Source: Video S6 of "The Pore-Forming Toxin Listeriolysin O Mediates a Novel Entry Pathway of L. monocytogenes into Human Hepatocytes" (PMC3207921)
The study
The authors ask what part LLO, a secreted toxin that binds cholesterol in host membranes and forms pores, plays when Listeria meets cultured human hepatocytes (HepG2). They use bacteria, toxin-coated beads and purified toxin.

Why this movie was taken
It shows live HepG2 cells given purified soluble LLO at 0.5 nM, with no bacteria or beads mentioned. Companion movies use a higher dose, drugs, or an LLO variant that cannot form pores. Single panel, phase contrast, 100X objective, 37°C; there is no fluorescent marker. The methods for all movies say one image every 10 s for 40 min, with LLO added 10 min after recording starts, and playback sped up 198 times. This file has only 115 frames, so its exact interval and span are uncertain. A "+ LLO" label is present in the last frame and absent from the first. No clock or scale bar is visible in the first or last frame.

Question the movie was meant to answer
What, if anything, changes in the cells after LLO is added, when, and where?

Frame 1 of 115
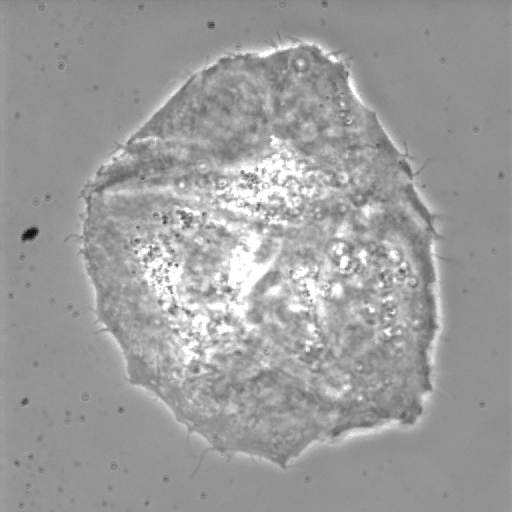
HepG2 cells, a human hepatocyte line, are growing here as a small, tightly joined island, the way liver epithelial cells normally hold together through cell-cell junctions. Cortical actin supports each plasma membrane, and endocytosis and exocytosis continually exchange that membrane with internal vesicles. The membrane is rich in cholesterol, the molecule LLO binds. From other work, LLO monomers gather on cholesterol-containing membranes and insert as large pores, letting calcium in and potassium out; cells can survive limited damage by resealing or removing the injured membrane. A dose of 0.5 nM tests whether a little toxin alone, without bacteria, makes living cells respond at their surface or inside, or instead kills them.

No toxin label is present yet, so this is the baseline, and the cells look intact and healthy. The outer margin is well spread and anchored, with short, thin filopodia or retraction fibres and no blebs or broad ruffles. Bright ridges probably mark contacts between cells, and the brightest central cleft could be a bile canaliculus-like space, though phase contrast cannot prove it. Granules and round vesicles, probably lipid droplets, lysosomes and endosomes, crowd the thick cell centres, while the peripheral cytoplasm is smoother. A few sizeable vacuoles already exist before LLO, so later vesicles must be judged against them.

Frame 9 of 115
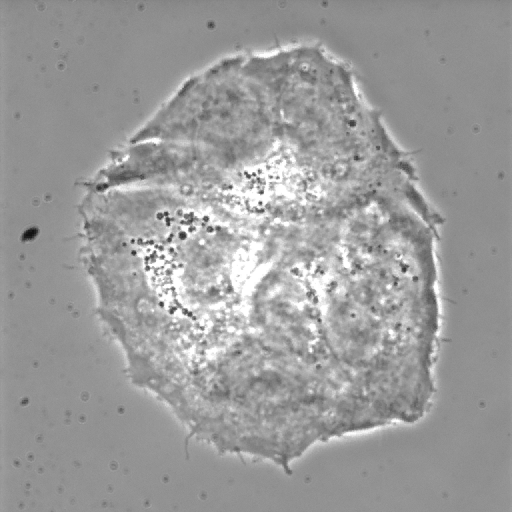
The HepG2 cells are still in the untreated baseline, with no toxin label yet, and they are rearranging their contents while the island holds its shape. In the cell on the right, the large, bright vacuoles near the nucleus shift within the first few frames from a compact group into a short chain. Vesicles may be carried along microtubules there, or may fuse and divide. Late in the interval the focal plane rises abruptly and the vacuoles look dimmer and smaller, so I cannot say that any were lost. Vacuole movement therefore occurs without LLO, and a few appearing or fading later will not by themselves show a toxin effect.

The many dark granules are probably not newly made. They sharpen and fade together as focus shifts, so they are more likely existing lipid droplets or lysosomes.

At the margin, fine filopodia or retraction fibres come and go, as expected of ordinary actin turnover and adhesion. The cells neither bleb nor ruffle broadly, and their contacts stay closed.

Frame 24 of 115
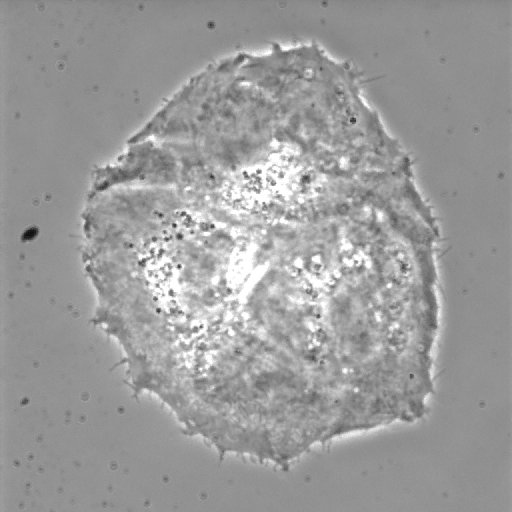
The HepG2 cells are still without toxin label, and their endolysosomal traffic continues while the island keeps its shape. In the right-hand cell, the bright round vesicles along the upper edge of the nucleus gather into a fuller, looser cluster, with others strung down its side. Dynein-driven transport toward the cell centre, fusion of endosomes, or fluid uptake could each produce this. A focus shift may exaggerate it, since the dark granules in the left-hand cell fade over the same frames.

At the margin, the cells retract some long fibres, including the bent one at the lower left, and carry many short spikes, which fits continuing actin and adhesion turnover. The small wedge of cytoplasm between the two ridges at the upper left looks broader, perhaps from slight local spreading. No cell blebs, swells or detaches, so this perinuclear vacuolation belongs to the baseline.

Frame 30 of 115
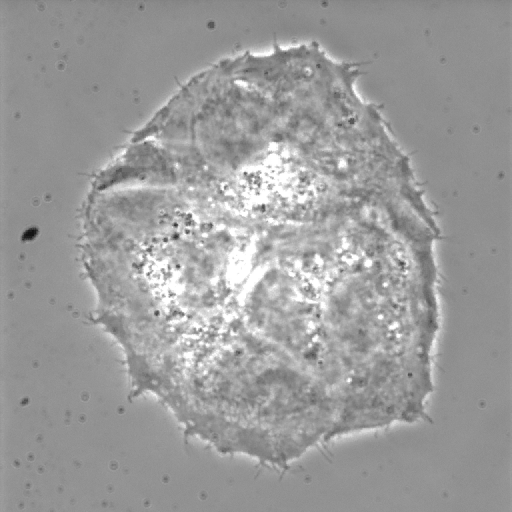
The HepG2 cells are pulling in slightly at their outer margin while staying anchored at discrete points. No toxin label is visible yet, so I still treat this as baseline, though if the file covers the full 40 minutes, LLO would be due about now. Mainly in the later part of the interval, the edge at the upper right sinks into a notch beneath a tuft of fine fibres, and the top and lower edges become more scalloped, with thin fibres at the tips. Cortical actomyosin tension probably draws in the membrane between adhesions, leaving retraction fibres. New filopodia could also supply some spikes, and loss of thin lamella is an alternative to active contraction.

Inside, vesicles keep shifting: the perinuclear cluster in the right-hand cell persists but rearranges, consistent with ongoing endosomal traffic. The central cleft bends slightly yet stays in place, suggesting small movements of neighbouring cells. No bleb, broad ruffle or swelling appears, so modest edge retraction must be allowed for when judging a toxin response.

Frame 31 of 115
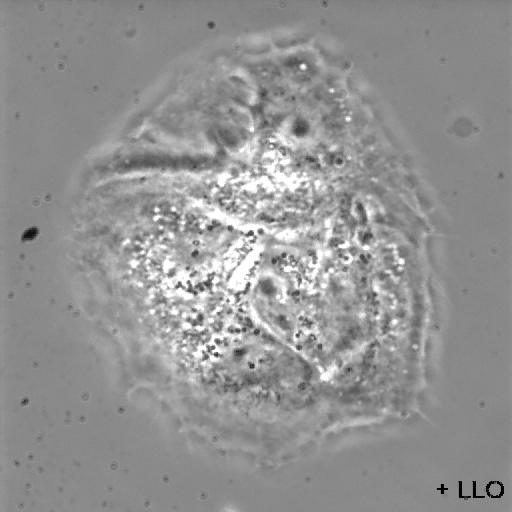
LLO has just been added: its label appears here for the first time, and the HepG2 cells now face the toxin. From other work, the earliest steps, LLO binding to cholesterol and assembling into pores, are invisible in phase contrast, so the toxin may already be acting unseen.

I would not call the abrupt change in the cells a response. Margin, granules and contacts all change together in one frame, as expected if adding the solution shifted focus to a higher plane. The outer edge blurs while the island keeps essentially its earlier footprint, so the faded spikes are not proof of retraction.

This plane shows the thicker cell bodies better: dark round bodies, probably nucleoli, and a continuous bright border between the lower cells, supporting intact contacts. Dark granules line the central cleft, perhaps lysosomes or lipid droplets near a canaliculus-like space. No definite blebbing or detachment is visible, though slight swelling cannot be judged until focus settles.

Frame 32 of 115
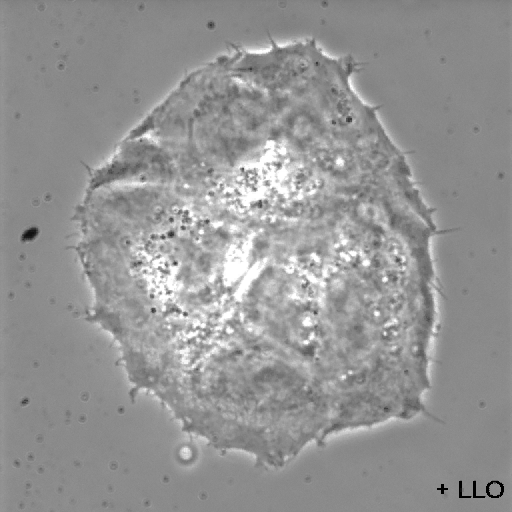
The HepG2 cells show no definite response in their first moments with LLO. With focus back near the attached surface, the margin is again sharply scalloped, and its spikes and notch sit essentially where they did before the toxin. This supports the earlier reading that the abrupt change was optical: the cells had not lost their filopodia or retraction fibres, and they remain anchored.

The central cleft persists as two bright bands, and vesicles still fill the perinuclear cytoplasm. Their changed contrast tracks the focal plane, so I cannot read it as new vacuolation or opening of a contact. The bright sphere just outside the lower left margin is separate from the cells, more likely a floating particle than a shed bleb.

LLO may already be binding cholesterol and forming pores, but any ion flux or repair is not yet expressed as clear swelling, ruffling or blebbing.

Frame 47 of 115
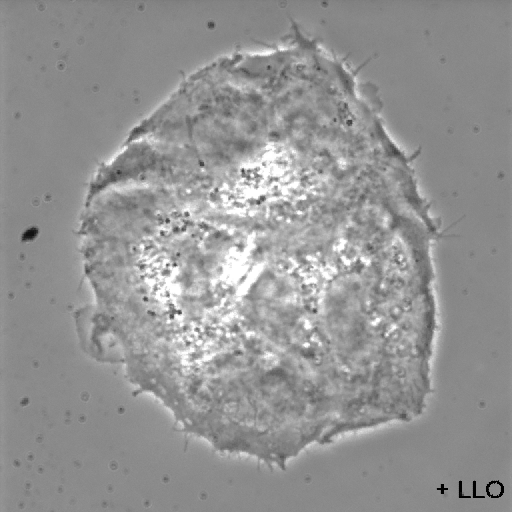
The HepG2 cells are now pushing out thin sheets of membrane, the first clear change since LLO was added that the baseline did not show. Spikes at the top and upper right lengthen first, probably as filopodia, and a small curled loop rises on the top edge. A smooth lobe then fills part of the upper right notch; it could be a lamella or a shallow bleb. One frame later, at the lower left margin, a cell quickly extends a pale flap with a dark, folded rim around a bright pocket, most like an actin-driven ruffle.

In other work, calcium entering through LLO pores activates protein kinase C, Rac1 and Arp2/3-driven actin projections (PMC6204736), so this is probably a response to pores, though none is visible here. Few sites respond, so spontaneous ruffling is still possible. If recording spans 40 minutes, this comes just under five minutes after addition.

The cells otherwise stay spread and joined, without general swelling, and granule changes still follow focus. The bright sphere drifted off, confirming that it was a floating particle.

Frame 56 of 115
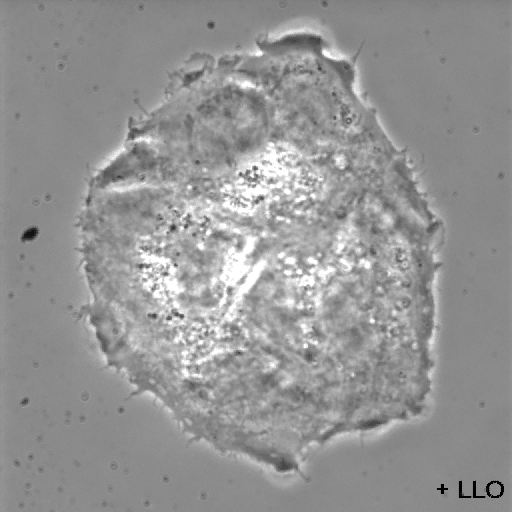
The HepG2 cells are now ruffling at several separate points around the island, so spontaneous activity at one edge is a weaker explanation than it was. At the top, the spiky tip gives way to a small fold early in the interval, which grows into a broad, thick, phase-dark ruffle with a bright halo, as expected of membrane raised off the substrate. A frilly ruffle then appears at the upper left margin, the bottom tip thickens and pushes out, and a small loop arises on the right edge.

The lower left flap meanwhile folds back into a dark ridge against its cell. Such cycles suggest bursts of Arp2/3-driven actin assembly followed by collapse, possibly enclosing fluid, though no macropinosome can be followed inward here. The lobe in the upper right notch has also gone.

The added fluid alone is an unlikely trigger: in a companion movie, cells given an LLO variant that cannot form pores, at a higher dose, kept spiky edges without such sheets. Pore-driven ion flux is therefore the likelier trigger, though it is not visible here. Cells stay joined and spread, without general swelling, so this is not overt lysis.

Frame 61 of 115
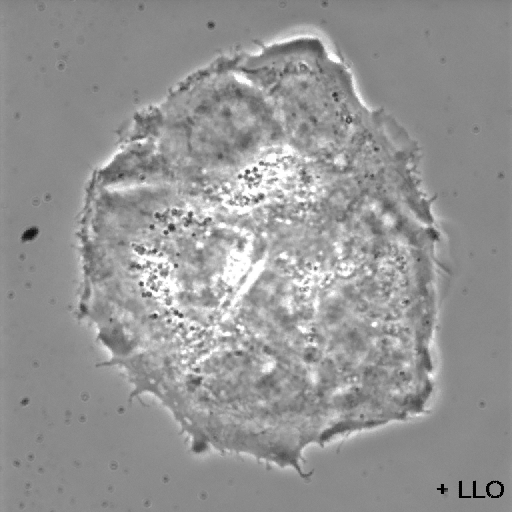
The HepG2 cells keep ruffling, but the active sites change: some membrane sheets collapse while others form, so each burst is local and short-lived. On the right edge, the small loop first folds into a dark tuft, and a broad, very pale veil crossed by a fine line then spreads from the same place. Late in the interval, a second thin flap spreads from the upper right margin. Their thinness and irregular outlines fit lamellipodia or young ruffles driven by branched actin, though the smooth veil could be a shallow bleb.

The frilly ruffle at the upper left flattens against its cell within two frames and then rises again at the same spot by the end of the interval. The bottom tip loses its broad bulge, leaving a spiky point and a curled fibre. A small fold on the lower left margin condenses into a dark knob, while the top ruffle persists.

Repeated local calcium entry through LLO pores could explain this pattern, but it remains a guess. The darker granules follow focus, no vesicle can be traced from a collapsing ruffle, and the cells remain joined without obvious swelling.

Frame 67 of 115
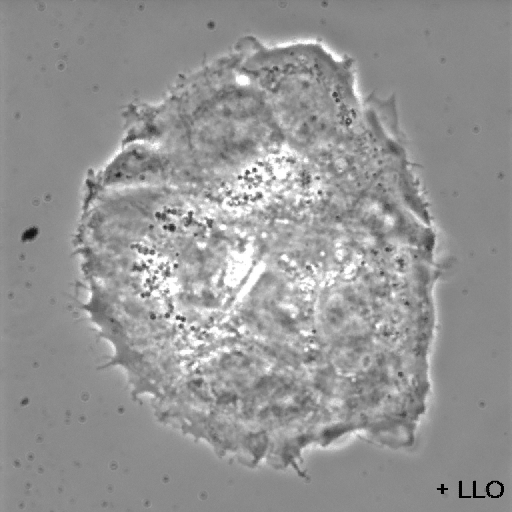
The HepG2 cells keep cycling through local protrusion and collapse, and a new site opens at the lower right corner, where the edge had been quiet. A smooth, pale lobe bulges from it midway through the interval, enlarges quickly, then gains a dark, angular rim around a paler pocket. A smooth start could mean a shallow bleb, with membrane pushed off its cortex by pressure; the later folded rim fits a sheet containing actin better, perhaps because actin refilled the bleb or because it was a ruffle throughout.

Elsewhere, the broad veil on the right edge collapses to a small tuft, while the upper right flap draws into a pointed sheet. The top ruffle thins, the upper left frill grows taller and more folded, and small folds appear beside the top and bottom tips. Continued activity at the upper left suggests that the local cortex can respond repeatedly, possibly to renewed pore-driven calcium entry.

Bright patches appear briefly behind the new lobe, but I cannot trace them from it as macropinosomes. The cells remain joined and spread.

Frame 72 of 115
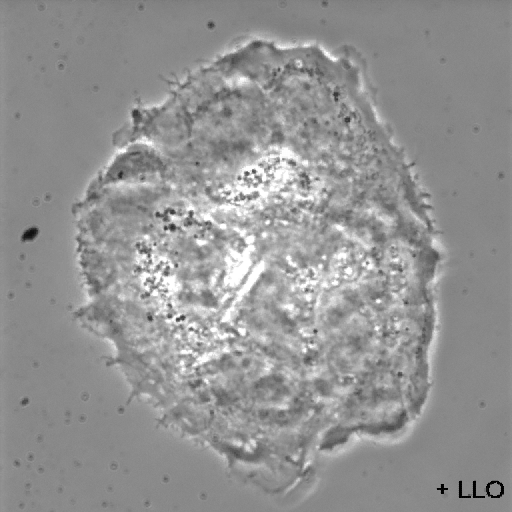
The HepG2 cells are still cycling membrane through protrusion and fold-back, and the bottom tip now gives the best view of a ruffle closing around fluid. At the lower right corner, the pocketed lobe quickly folds back and condenses into a thick dark ridge that then persists. This favours an actin-bearing ruffle over a simple bleb, which would more likely round up and shrink.

At the bottom tip, a dark fold rounds within a frame or two into a ring around a bright centre, and a second, smaller ring forms beside it while a thin, pale veil spreads beyond both. The smaller ring soon fades. The first comes to hold two or three bright, rounded bodies that remain behind the advancing veil, where none lay before. They are probably new macropinosomes formed by the ruffle, although phase contrast cannot show that they have sealed or whether LLO went in with the fluid.

The top edge broadens into a darker sheet, the pointed upper right flap gives way to a narrow veil, and the upper left frill shrinks to a knob. Such asynchronous activity suggests local actin control, perhaps by pore-driven calcium entry. The cells remain joined and spread, without evident lysis.

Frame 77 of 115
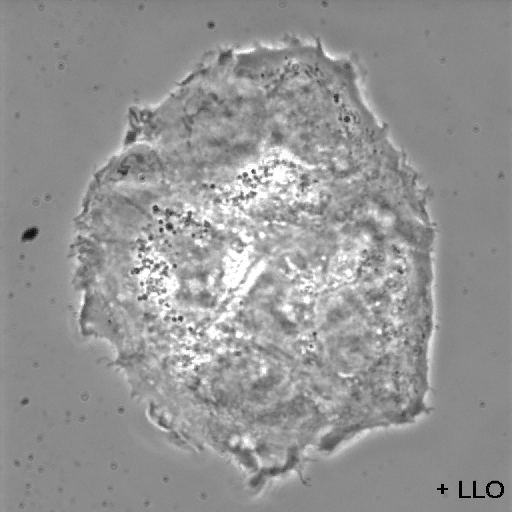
The HepG2 cells are folding back the sheets they had just extended while starting new ones, now mostly along the left side of the island. At the bottom tip, the pale veil rounds up, gains a dark rim and condenses within a few frames into a thick, curved ridge. This repeats the lower right corner's sequence and strengthens the case for actin-bearing ruffles. The bright, rounded bodies behind it stay almost where they formed and become more distinct as the sheet beyond them folds away. They therefore do not depend on that sheet, which strengthens their reading as macropinosomes, though they have not moved inward and sealing is unproven.

On the left margin, a spiky point swells into a smooth, pale lobe, then narrows to a dark, straight-edged sheet. A curled flap rises late on the lower left edge, near the first ruffle site, and the upper left knob thickens and becomes frilly again. Local cortex evidently can be reactivated, perhaps by new LLO pores and calcium entry.

The upper right veil and lower right ridge shrink. The cells stay joined and spread, so they are probably containing any damage.

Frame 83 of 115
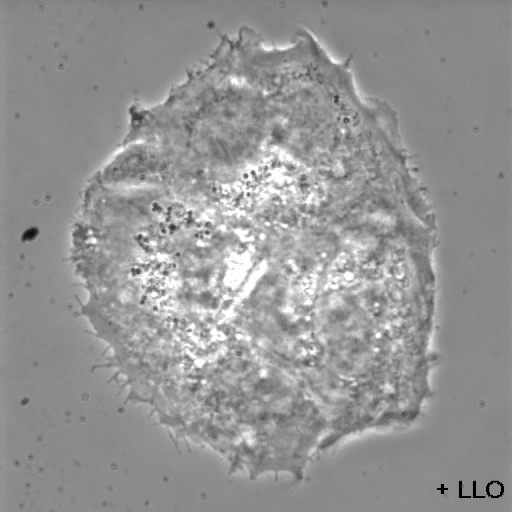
The HepG2 cells are now withdrawing most of the ruffles along the left and bottom of the island, and those edges return to a spiky, anchored state. They do not return to their old position: with most sheets gone, the island still covers about 6% more area than before LLO, so repeated protrusion has left some lasting spread. The curled lower left flap folds against its cell, shrinks to a small fold and is gone within a few frames. The left margin sheet first thickens into a dark, rounded mass, then flattens away, while the ridge at the bottom tip breaks down into a scalloped edge. Fine fibres lengthen or are exposed along the lower left margin during this collapse. They are probably retraction fibres left as actin sheets disassemble, though new filopodia or focus nearer the substrate could add to them.

The bright bodies at the bottom tip outlast the ruffle that formed them. A second example forms farther up the left margin, where a bright groove behind a dark fold shortens into a rounded, dark-rimmed body. Both are probably macropinosomes.

Protrusion has not stopped: a thin, pale veil grows at the upper right, and the top edge extends two points with a small loop. Bright vesicles in the right-hand cell look more distinct, but the changing focus and their presence before LLO prevent me from calling those new uptake. The cells remain joined, without swelling.

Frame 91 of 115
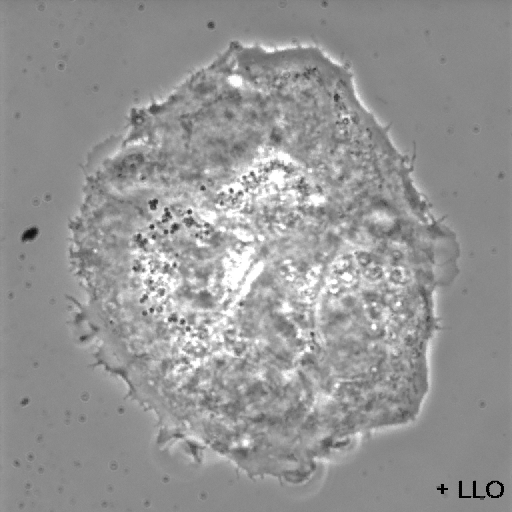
The HepG2 cells have resumed ruffling around much of the island, so the lull along the left and bottom was only a pause. On the lower left margin, a flap rises early, spreads into a thin, pale veil and then folds into small dark ridges. Another sheet nearby curls up and thickens. Near the bottom tip, a fold with a bright pocket forms, followed by a looped, haloed ruffle at the tip itself.

On the right edge, a small lobe swells and disappears within a few frames, while a separate, larger veil emerges farther up. The first could be a bleb or a short-lived ruffle; the second's uneven, lined surface favours a ruffle. The top points merge into a smoother, slightly withdrawn edge.

The bright bodies at the bottom tip resolve into one main vesicle, perhaps by fusion. The rounded body at the left margin lasts until late in the interval and then vanishes, so it may have shrunk, fused, reopened or left focus. Such recurrence suggests the stimulus persists, perhaps because LLO pores keep forming while cells repair others. A bright, curved line begins to show beside the right-hand cell's nucleus, perhaps its contact with a neighbour. Cells remain joined, without general swelling or lysis.

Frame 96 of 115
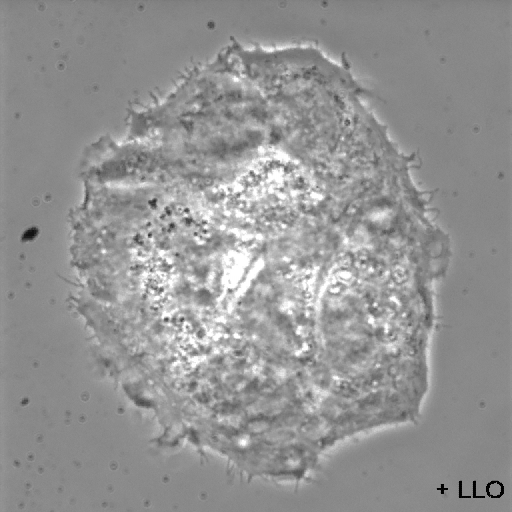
The HepG2 cells are folding back the ruffles at the bottom of the island while extending a new sheet at the upper left, so protrusion again moves from site to site. At the bottom tip, the looped ruffle folds down over several frames and the pocketed fold beside it flattens, leaving a spiky tip and a smooth, concave edge. A small bright body lies behind the tip where the loop collapsed, possibly trapped fluid. On the lower left, a flap briefly spreads as a veil, then shrinks to a small knob, while a ridge nearby thickens. The right-edge veil narrows progressively. The upper left veil first fades, then a jagged, textured sheet grows there, most like a new actin-driven ruffle reusing that cortex.

Inside the island, a bright, curved line along the nuclear side of the right-hand cell becomes conspicuous. It is probably the contact with its neighbour, either remodelling or standing taller; it began to show before the focus shift of this interval, so focus alone is a weaker explanation. A bright perinuclear vacuole in the same cell enlarges, perhaps through fusion.

Fine spikes stand out along the upper left, but fading granules indicate that focal shift, so new filopodia are uncertain. Continued cycling without swelling or detachment fits ongoing sublethal stress, possibly LLO pores opening while cells repair others.

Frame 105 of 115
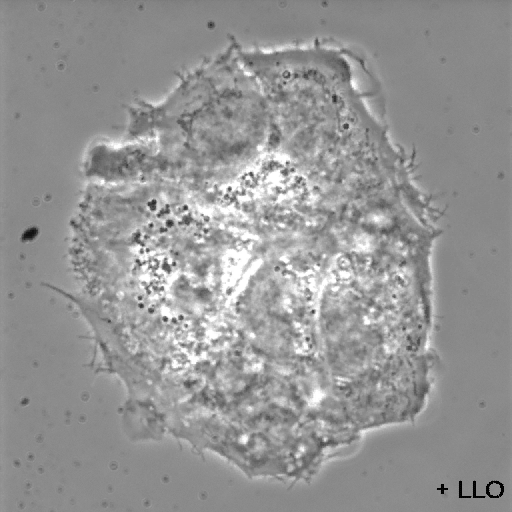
The HepG2 cells are still cycling membrane, folding one set of sheets into ridges while opening others, so the response has not run down. At the upper left, the jagged sheet folds down as the wedge of cytoplasm beneath it pushes outward and thickens into a dark, haloed lobe that then persists. Granules fill its inner half and it is continuous with that older wedge, so it is a thick part of a cell body, extended or contracted, rather than a folded ruffle alone. Beside it, the former frill site is briefly drawn into a taut, dark fold. The right-edge veil vanishes early, leaving spikes. At the upper right, a small lobe spreads into a veil and by the end is a large, dark-rimmed loop around a bright pocket, probably a ruffle, though a cup or bleb is possible.

The lower left folds flatten, and a tapered process lengthens farther up that margin. Its tip reaches beyond its earlier position, favouring actin-driven extension over a retraction fibre alone. New pale veils then appear at the lower left and lower right.

One bright vesicle near the bottom tip is the body left by an earlier ruffle. Several smaller ones cluster beside it; they may also be macropinosomes, but sharpening focus helps reveal them and I did not see them form. The cells remain joined, without general swelling or lysis.

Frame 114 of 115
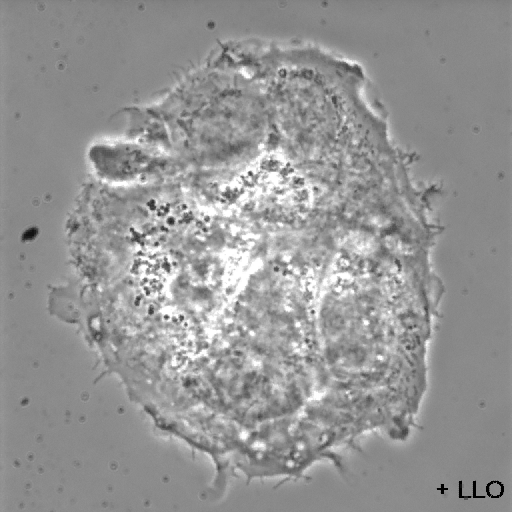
The HepG2 cells are still opening and collapsing membrane sheets near the end of the recording, so the response to LLO remains active. At the upper right, the loop quickly swells into a smooth, rounded, very pale veil, then shrinks within a few frames to a small fold around a bright pocket. Its even outline keeps a bleb possible. The lower right corner swells too, but condenses into a dark knob, like the earlier actin-bearing ruffles.

On the left margin, the tapered process disappears and a broad flap opens near its base. Behind that flap, a bright slit between dark folds rounds within about two frames into a dark-rimmed, bright body that then stays, the third such fold-to-vesicle sequence and probably another macropinosome. The lower left veil folds into dark ridges, while a curved process extends beside the bottom tip. The upper left lobe stays thick; its end curls, then rounds.

The bright line beside the right-hand cell's nucleus now reaches toward the margin, perhaps a remodelling contact or a focus change. The vesicles at the bottom tip remain, though sealing and what they carry are unproven. Continued attachment and spreading without general swelling fit sublethal pore injury being repaired, though no repair step is visible.

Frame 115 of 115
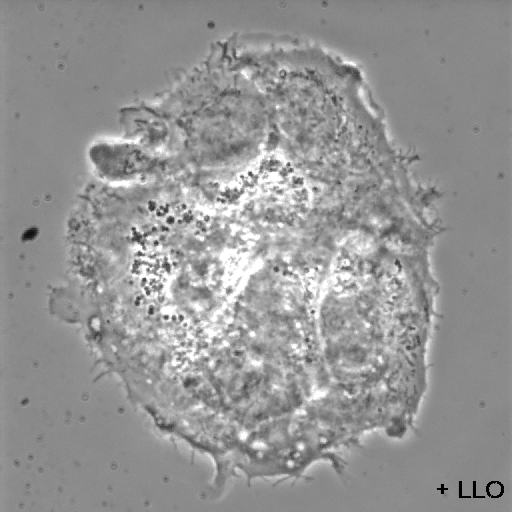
The HepG2 cells are still remodelling their margin in the last frame, so the ruffling has not stopped by the end of the recording. In this single step, a faint veil above the upper left lobe gains a dark, folded rim, and a thin, pale sheet appears along the top edge. The small flap on the right edge flattens, while the lower right knob becomes more compact. Simultaneous extension and collapse again fit local bursts of branched actin. The contact between the two lower right cells looks brighter, but one frame cannot separate remodelling from focus.

Overall, the margins were spiky and quiet before LLO, then ruffled recurrently at shifting sites while the cells stayed joined. The island ends with about 10% more area than before LLO, sheets included, gained along the left and bottom while the right edge drew back slightly. At least three folds left bright bodies that are probably macropinosomes, although sealing is not shown. Companion movies support pores and actin as necessary: a variant that cannot form pores, or LLO with cytochalasin D, produced no comparable wave of sheets. Calcium entry is the likely link from other work (PMC6204736), but neither pores nor calcium are visible here.

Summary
HepG2 cells hold together through junctions, while cortical actin shapes their free membrane. In other work, LLO binds membrane cholesterol and forms pores that admit calcium, and cells can repair limited injury. Label timing suggests about 20 s per frame, so times are estimates.

Before LLO (frames 1–30, 0–10 min), the cells kept spiky margins, and their vesicles moved without toxin. The label appears at frame 31 (about 10 min) with an abrupt focus shift; the margin is unchanged at frame 32. Spikes then lengthen, sheets appear at frames 45–47 (about 15 min), and by frame 56 (18 min) several sites ruffle. Sheets repeatedly extend, fold and collapse, with a partial lull near frame 83 (27 min), renewal by frame 91 (30 min), and activity still present at frame 115 (38 min). The island also spreads, ending about 10% larger, sheets included, mostly along the left and bottom. At least three folds leave bright, rounded bodies, probably macropinosomes. The cells stay joined, without obvious lysis.

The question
After LLO, the cells begin recurrent, shifting ruffling at their free margins, first clear just under five minutes after addition and continuing to the end, with modest net spreading. Frames 1–30 show the quiet baseline; frames 47, 56, 67, 91 and 115 show the response. Companion movies help with cause. A pore-deficient LLO variant at 10 nM, added at the same point, produced no such sheets and no lasting spread, so added fluid or toxin binding alone is unlikely. LLO with cytochalasin D also gave no such wave, so dynamic actin is needed. At 1.2 nM, sheets began within about two minutes and bright vesicles formed behind them. Pore formation is therefore probably required, though each condition was viewed as one field. Other work links LLO pores to calcium entry, protein kinase C, Rac1 and Arp2/3 (PMC6204736); none is visible here. Vacuoles deep in the cells are not convincing evidence, because they moved beforehand and focus drifted. Sealing of the marginal vesicles and membrane repair remain unproven.

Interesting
1. The cortex reuses sites, especially at the upper left and bottom tip, after earlier ruffles collapse, and net spreading is one-sided. Local calcium entry, adhesions or curvature might prime these places. Recurrence is clear; the cause is a guess. Imaging calcium, actin and labelled LLO together, and scoring whether sites repeat beyond chance, would test it.

2. The persistent upper left lobe is the wedge of cytoplasm seen between two ridges before LLO. It extends and thickens at frames 97–105 as a sheet above it folds, and granules fill its inner half, so a cell process has probably contracted, thickened or swollen locally. Confidence is moderate that it is cell body rather than a ruffle, low for the mechanism. Membrane and actin labels with z-stacks, plus myosin inhibition, could distinguish these.

3. At the bottom tip, a dark fold closes around bright bodies at frames 67–69, and a bright vesicle remains there until frame 115, about 15 minutes, without travelling far inward. Similar sequences occur on the left margin at frames 78–88, where the body then vanishes, and at frames 108–115. Macropinosomes are likely, with moderate confidence. Whether they remove pores is doubtful: one study found that the endocytic routes it tested do not directly take up LLO pores (PMC6215411). Fluorescent dextran, a membrane dye and labelled LLO, imaged in three dimensions, would test sealing and cargo.

